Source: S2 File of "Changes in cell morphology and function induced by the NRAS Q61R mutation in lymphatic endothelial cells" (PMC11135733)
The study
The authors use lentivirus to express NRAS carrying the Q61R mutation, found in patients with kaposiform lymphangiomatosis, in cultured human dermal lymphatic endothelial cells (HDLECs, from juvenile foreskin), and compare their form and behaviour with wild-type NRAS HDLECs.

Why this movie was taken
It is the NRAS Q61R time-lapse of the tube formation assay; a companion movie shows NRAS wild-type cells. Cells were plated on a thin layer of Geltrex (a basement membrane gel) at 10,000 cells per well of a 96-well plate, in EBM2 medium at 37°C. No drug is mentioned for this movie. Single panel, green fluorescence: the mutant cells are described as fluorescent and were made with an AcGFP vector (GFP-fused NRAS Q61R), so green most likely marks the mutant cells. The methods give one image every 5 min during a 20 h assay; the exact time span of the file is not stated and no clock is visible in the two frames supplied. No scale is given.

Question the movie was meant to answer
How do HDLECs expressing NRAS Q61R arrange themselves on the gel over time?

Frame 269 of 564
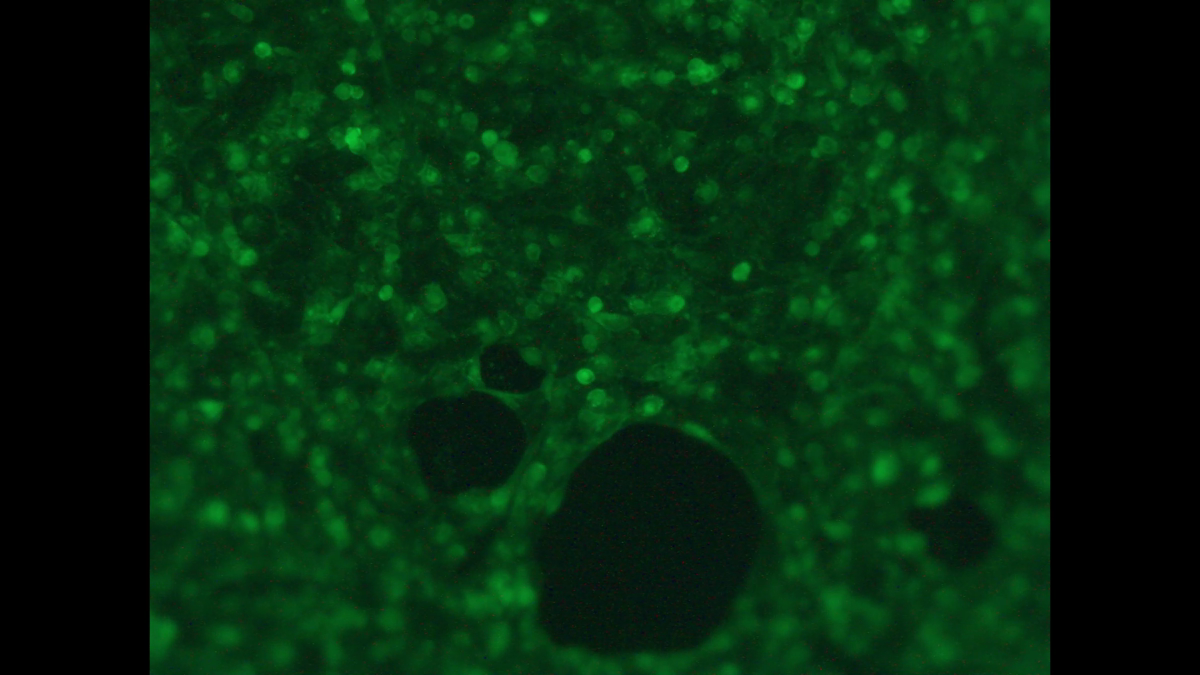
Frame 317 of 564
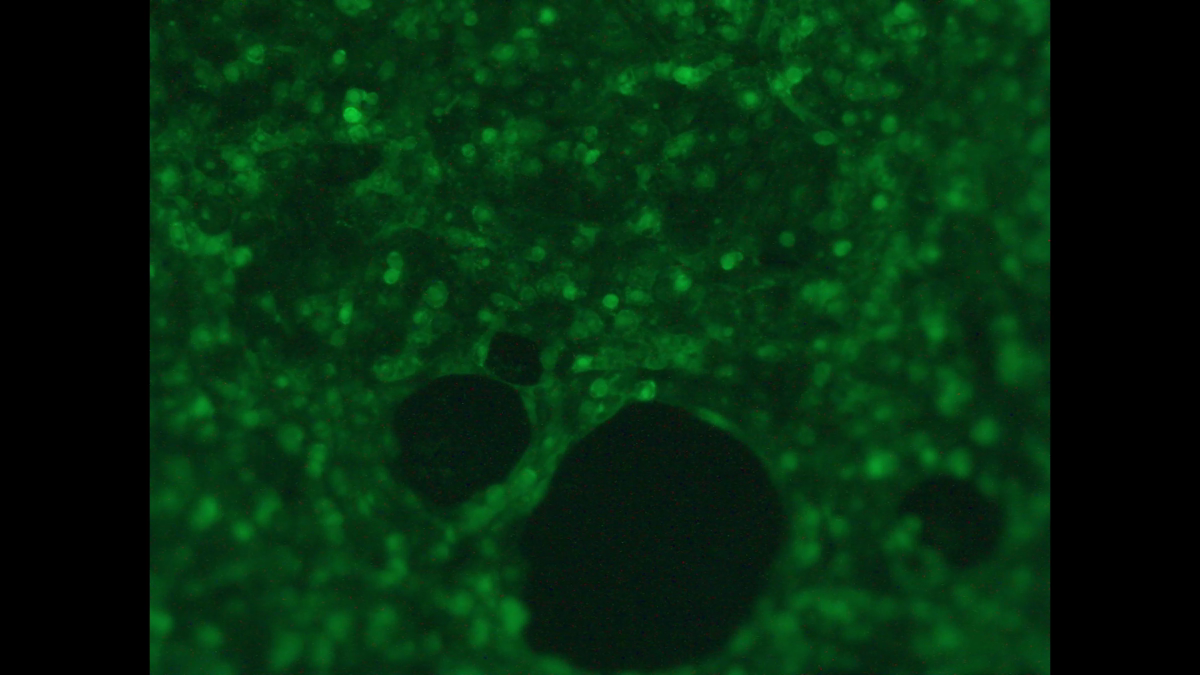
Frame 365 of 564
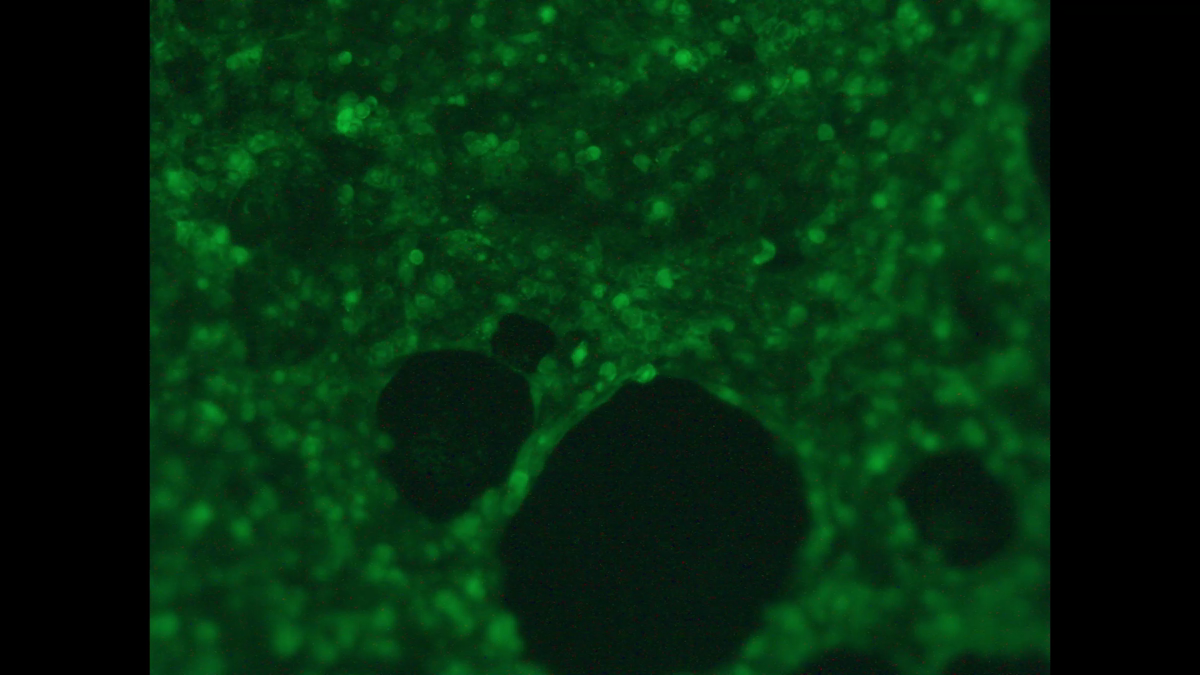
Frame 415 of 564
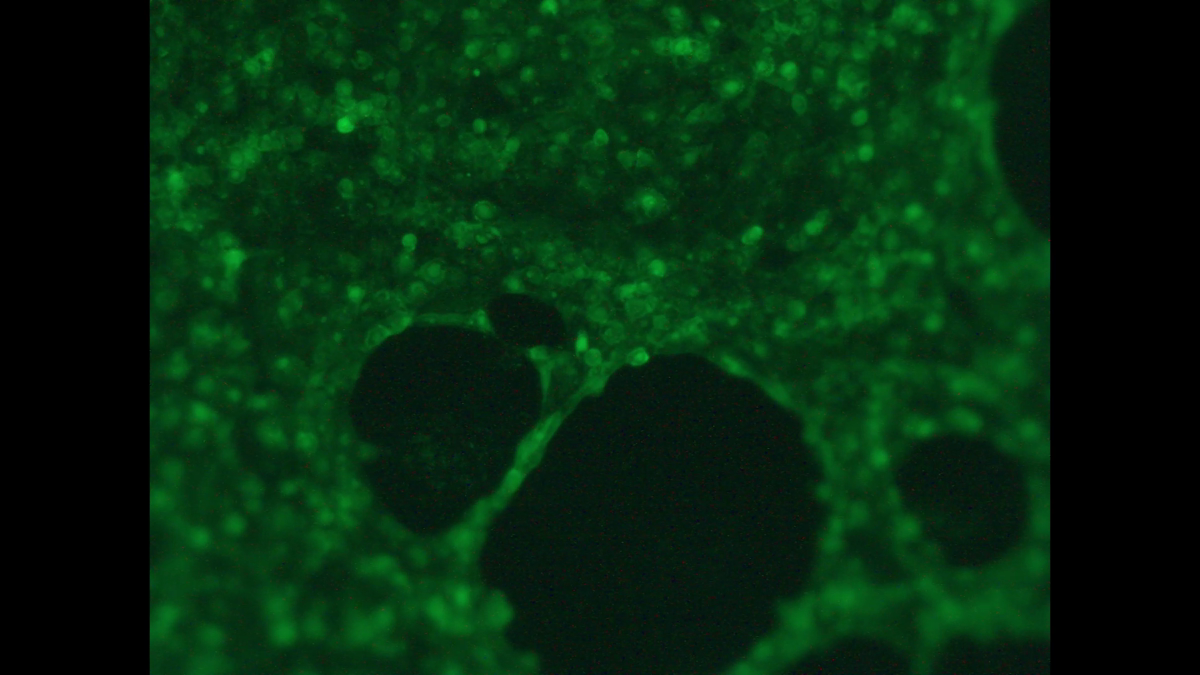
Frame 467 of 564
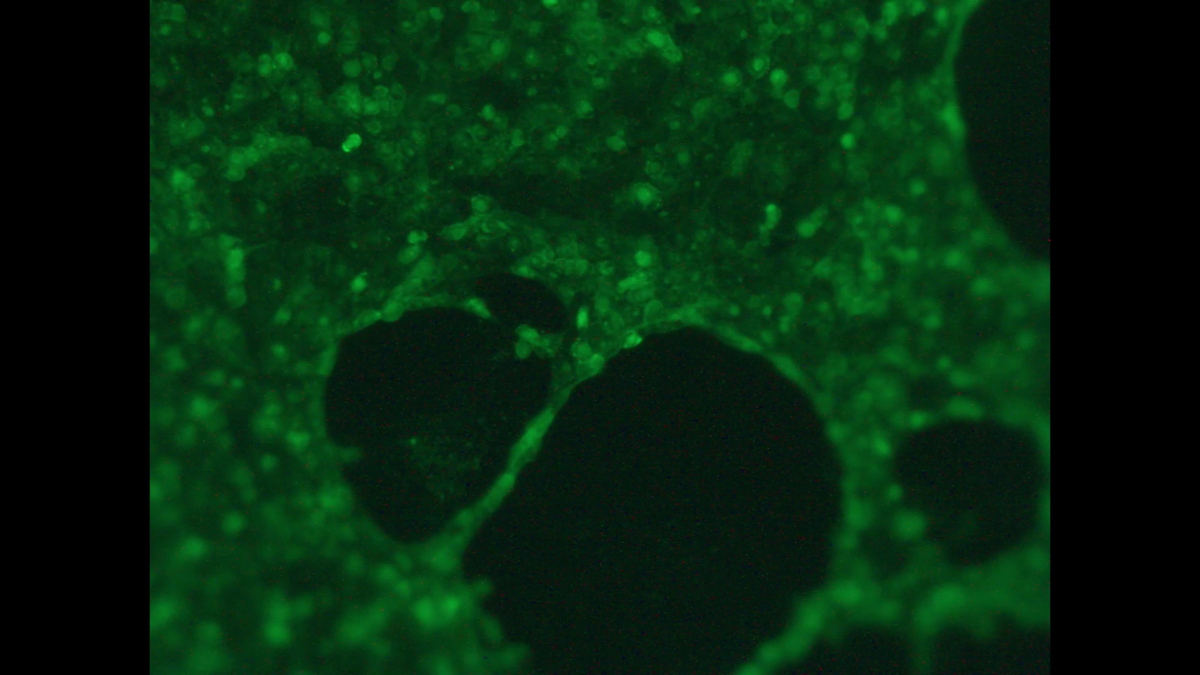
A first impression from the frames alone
A stationary granular patch appears in one hole and becomes more distinct. A dim speckled patch is hinted at around frames 257-317, stays in nearly the same place while the surrounding borders move far outward, and has clearer grains by frames 514-563. It overlaps the area where this hole already lay at frames 49-107, so it is not simply a print left where the sheet last sat. The much larger floor of the neighbouring hole looks uniformly dark. Possible sources are GFP-NRAS membrane fragments, retraction-fibre or migrasome-like deposits, secreted vesicles collecting on the gel, a very thin spread cell, or exposed plastic or debris. The growing distinctness would fit accumulation, but a focus shift could produce it too.

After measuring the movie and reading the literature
Glowing grainy patch gathers in an emptied hole
In one hole of a contracting sheet of mutant lymphatic cells, a green grainy patch appears on floor that had been bare for hours and then brightens; it could be collected cell debris or a very thin cell, and this movie cannot tell which.

What this movie cannot settle comes first: there is no membrane or nuclear dye, no z-stack and no fluorescent wild-type movie, so neither the identity of the patch nor any link to the mutation can be tested.

As the NRAS Q61R sheet contracts, round holes open in it. On the floor of one, a grainy green patch appears and brightens. A small box of that floor, bare since before frame 100, stays near 26 grey levels to about frame 250 and reaches about 40 by frame 516, while bare floor in the same hole and in the big hole changes by 1-2 levels. The material therefore arrived after the sheet had gone. In-focus cells keep their sharpness from frame 342 on, so refocusing is not the cause.

This growth is shown in one hole of one movie. At frame 555, two of five scored hole regions hold a compact bright patch. The second is smooth and blurred, and growth was not shown there.

The first reader called the patch stationary; roughly, it is. At frames 340-440, however, 17 of 21 tracked grains drift left. I first took this as movement inside a living cell. A further test went against that: grains closest to the receding wall move fastest (r = 0.85), and only 7 of 21 keep up with the wall. Gel stretched by the contracting sheet explains this. It does not explain the brightening, which needs new material. One bright particle was seen to cross the floor, park in the patch and fade; other arrivals are suggested only by kymographs.

Two readings remain close. Loose GFP-bearing debris and vesicles collecting on a sticky or low spot of gel has a slight lead, about 43%. A very thin cell filled with vesicles or swallowed debris is about 37%: its width, five to six rounded-cell diameters, is plausible for the large flat mutant cells of Fig 1, but no nucleus or edge is seen. The debris reading is weakened by the near-empty biggest hole and by the absence of measured inward flow. Migrasome-type deposits should appear where and when the sheet withdraws, which is not the case in the test box.

The paper does not mention the patch in what I read, and Fig 2 is too coarse to judge. The nearest opened paper describes contractile tearing of a cell-gel layer; endothelial particle uptake is also known. What is left is a small unremarked detail, probably ordinary.

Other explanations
1. A very thin spread cell on or under the gel, grains being vesicles or taken-up debris, about 37%. For: bounded patch about 80 px wide, 5-6 rounded-cell diameters (14 px); grain pattern turns over; particle enters, parks and fades; Q61R cells are large and flat. Against: no nucleus or cell edge; drift explained by gel stretch. Needed tests, not possible here: membrane and nuclear dye, z-stack.
2. Retraction-fibre or migrasome-like deposits left in place, about 8%. For: grains on vacated ground, and gel stretch could move fixed deposits. Against: the test box was bare and dark to about frame 250, and most vacated ground is dark.
3. Gel stretch alone, with no new material, about 5%. For: r = 0.85 above. Against: it moves grains but does not explain a box rising from 26 to 40 levels; later (frames 440-564) grains average -0.03 to -0.05 px per image while the wall recedes at -0.97 to -1.70, though by then they are far from it.
4. Focus, haze, camera pattern or compression, about 4%. Against: checks.
5. Inert debris on the plastic below the gel, about 3%. Against: appears at about 7 h and grows.

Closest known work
Nearest: PMC6834294 (opened, passages): Matrigel patterning as contractile tearing and creep of a cell-gel composite with widening holes. Same: hole opening and gel dragged by contraction, which also fits the grain drift here. Left as new: only that green material gathers and brightens on the floor of one hole.
PMC4859537 (opened, passages): HUVEC take up bacteria and 2 um beads; cites endothelial uptake of apoptotic debris. Differs: no gel, no holes; uptake is not shown here.
PMC5691206 (opened, passages): spreading cell layers fill with particles taken from the substrate. Differs: plated microparticles, not shed material.
PMC5674152 (opened, passages): migrasomes adhere where formed. Differs: here material appears on floor bare for hours.
PMC9600603 (opened, passages): Matrigel assay; nothing on hole floors in the passages read.
PMC11840724 (abstract opening only, not opened): leptomeningeal lymphatic endothelium clearing erythrocytes.
Seven searches found no report of this exact event.

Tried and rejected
Active grain movement as evidence for a cell: withdrawn. My earlier statement that several grains outrun the wall is weak: 7 of 21 keep up or are faster, including a row where a local bump moved the other way, and speed falls with distance from the wall, as gel stretch predicts. Inward flow to a sink: not found (only 3 tracks before frame 340). Thresholded patch area: contaminated by edge haze. Masked box after frame 438: dropped the brightest grains, redone unmasked. Spot counts: noise alone gives 21-41 in the big hole. Right-hole time course: segmentation failed at both ends; its peak was flat (+4.3 to +5.2) at frames 366-486, so growth there is not shown. The big hole is not perfectly clean: peak +10.8 and 0.7% bright pixels. Focus shift: rejected.

